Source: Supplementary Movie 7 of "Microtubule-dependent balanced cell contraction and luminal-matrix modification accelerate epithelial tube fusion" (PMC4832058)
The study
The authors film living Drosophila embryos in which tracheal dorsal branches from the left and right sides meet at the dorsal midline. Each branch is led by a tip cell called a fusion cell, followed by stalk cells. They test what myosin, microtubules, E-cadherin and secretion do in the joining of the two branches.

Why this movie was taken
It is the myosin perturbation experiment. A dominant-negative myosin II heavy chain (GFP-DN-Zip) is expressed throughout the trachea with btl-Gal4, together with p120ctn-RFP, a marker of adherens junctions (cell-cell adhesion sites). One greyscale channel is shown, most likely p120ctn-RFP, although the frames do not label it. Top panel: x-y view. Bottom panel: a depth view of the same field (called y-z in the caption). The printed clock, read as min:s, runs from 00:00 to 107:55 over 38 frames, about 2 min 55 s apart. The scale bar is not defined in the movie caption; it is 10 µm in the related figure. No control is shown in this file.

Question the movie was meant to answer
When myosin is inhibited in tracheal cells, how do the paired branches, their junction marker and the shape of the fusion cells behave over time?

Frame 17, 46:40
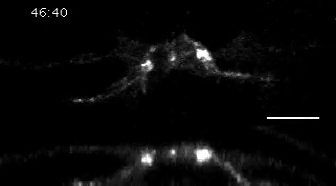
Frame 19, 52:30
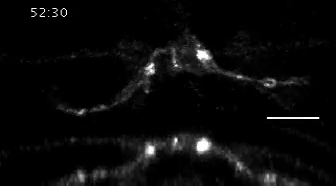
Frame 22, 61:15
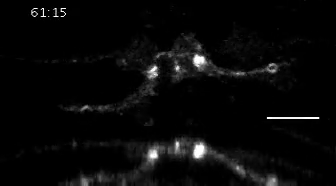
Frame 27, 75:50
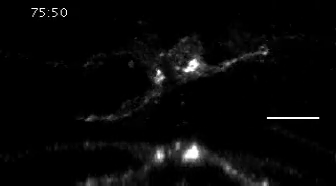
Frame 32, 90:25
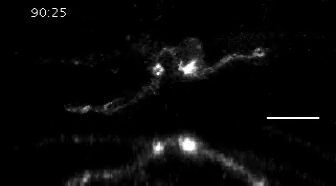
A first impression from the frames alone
Shortening after contact is nearly all on one side: branch A's fusion cell seems to stall early, not both cells contracting weakly. By eye, if the bar is 10 µm, the branch A segment stays about 4.5-5 µm from 46:40 to 90:25. This takes the tip of the larger junction's prong, or the spot that reappears beside it, as the contact. The branch B segment falls from about 5.5-6 to about 2 µm. The final 6 µm gap would then be one cell that barely shortened plus one that nearly finished, not two half-contracted cells. This is stronger than Note 9, which used a faint last spot at 75:50 and read both cells as compacting. DN-Zip is meant to act in both cells, so this suggests a per-cell difference in contractility, DN-Zip dose or timing, or one cell lengthening under its partner's pull. The segment identities are inferred, and depth tilt is not corrected.

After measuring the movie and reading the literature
Only one of two joining cells shortens
In the one fly-embryo movie with myosin inhibited in the airway, one of the two cells that meet to join the tubes shortens by about three quarters while its partner stays almost the same length, so most of the gap left at the end belongs to one cell.

Two tests that a claim about myosin would need cannot be run: the balance of the other eight DN-Zip pairs, and GFP-DN-Zip in each cell. What follows concerns 1 of 9 pairs.

When two tracheal branches meet, each tip cell normally shortens and the contact stays near the middle. Here only one side does. From first clear contact (frame 13) to frame 32 the left half (A) goes from 5.3 to 4.4 µm and the right half (B) from 7.7 to 1.6 µm (bar taken as 10 µm). Over frames 17-32 the rates are 0.012 and 0.108 µm/min. The paper's balance index rises from -0.18 through zero near frame 20 to +0.37 to +0.54. A random 2.5 px error in the contact does not change the order of the rates, and an edge measure free of hand picking agrees.

Some measurements limit this. B started longer, so its shortening first equalised the pair. A did not stall; it hardly shortened from contact on. If the depth axis is stretched threefold, A's shortening rises to about 20% and B's falls to 60%. Late B values are rough, because the contact joins a saturated junction. Drift could not be measured, so whether A is dragged along is inferred.

The same tracking separates known cases. In the laser movie the heated side lengthens, about 68 to 99 px, while its partner falls from 54 to 21; the unperturbed pair shortens on both sides. The control in the microtubule movie shortens on both sides; the Spas pair becomes unbalanced and then recovers. The DN-Zip pair resembles these perturbed pairs, except that A does not lengthen.

The cause is untested. Unequal net contraction fits best. More DN-Zip in A is not favoured, since co-driven p120ctn-RFP is dimmer on that side, a weak proxy. Greater load on A, less junction material in A, or chance remain. Chance is serious: control indices reach 0.4 to 0.57 at single times.

The source paper shows this movie in Fig. 3d and labels the contact beside the right junction at 72:55, while the text and caption say contraction was impaired or failed. It plots balance for laser and Spas, not DN-Zip; Supp Fig 4 shows only fusion failure. One-sided contraction is therefore the paper's own concept. What remains is a measured, unreported instance of it: in this pair 'failed to contract' describes one cell, not both.

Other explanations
Sub-causes overlap with the best explanation, so figures do not sum to one.
(1) Late spot is not the contact: about 7%. Against: continuous track, B's body edge runs into the prong, and the authors label C next to R at 72:55. For: spot splits at frames 24-27 and merges later.
(2) Depth or projection artefact: about 7%. Even z x3 leaves 20% against 60%, but the true z scale is unknown.
(3) More DN-Zip in A: about 15%. The only proxy points the other way: p120ctn-RFP, from the same driver, is about half as bright in the A segment (median 11-18 against 21-40) with a junction sum 2-4 times lower. Weak proxy: display scaling, depth, overlap. Unequal transgene levels within a pair do occur (Supp Fig 1C legend).
(4) Ordinary pair-to-pair variation, not due to myosin: about 30%, not excluded. Controls mostly stay within +/-0.3, but single points reach about 0.4 (Fig 5b), about 0.57 in the Fig 3c control and 0.44 in the S13 control, mainly when both lengths are small.
(5) Greater stalk or tissue load on A: about 15%, untested; drift prevents judging anchoring.
(6) Less junction material in A, so force is poorly transmitted: about 10%, fits the dimmer L junction, untested.

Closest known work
Nearest: PMC4832058 (source, opened). Same: L, C, R distances and balance index; contact drawn to one cell when its partner is laser-relaxed (N = 3); imbalance with Spas (7 series), one pair here reaching 0.60 then recovering. Left as new: only that 1 DN-Zip pair, with the transgene in both cells, is unbalanced in numbers.
PMC7729023 (opened, keyword passages): dorsal branch extension and intercalation; nothing on fusion-cell balance in those passages.
PMC5028017 (opened, keyword passages): Gyc76C in dorsal trunk fusion; no left-right balance in those passages.
PMC4445457 (not opened, abstract): heterogeneous contractile pulses between cells in the fly ventral furrow; same general idea, different tissue.
Eight searches gave no paper on left-right balance in myosin-inhibited fusion pairs; they match titles and abstracts of open papers only.

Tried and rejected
Depth artefact: weakened but not overturned for z x1 to x3. Mis-picked contact: jitter test and a threshold edge agree with the hand picks. A-side DN-Zip excess: the proxy has the opposite sign, weakly. Drift: background registration recovered a known test shift, but on real frames left and right disagreed and hit search limits, so no conclusion; my earlier statement that A is not rigidly anchored is withdrawn. S5: no distinct contact spot. S12: 5 frames. First automatic reading of the S13 lines failed at the arrowheads and was redone. Rates between movies were not compared because S13's clock and Fig 5's labels differ in format.

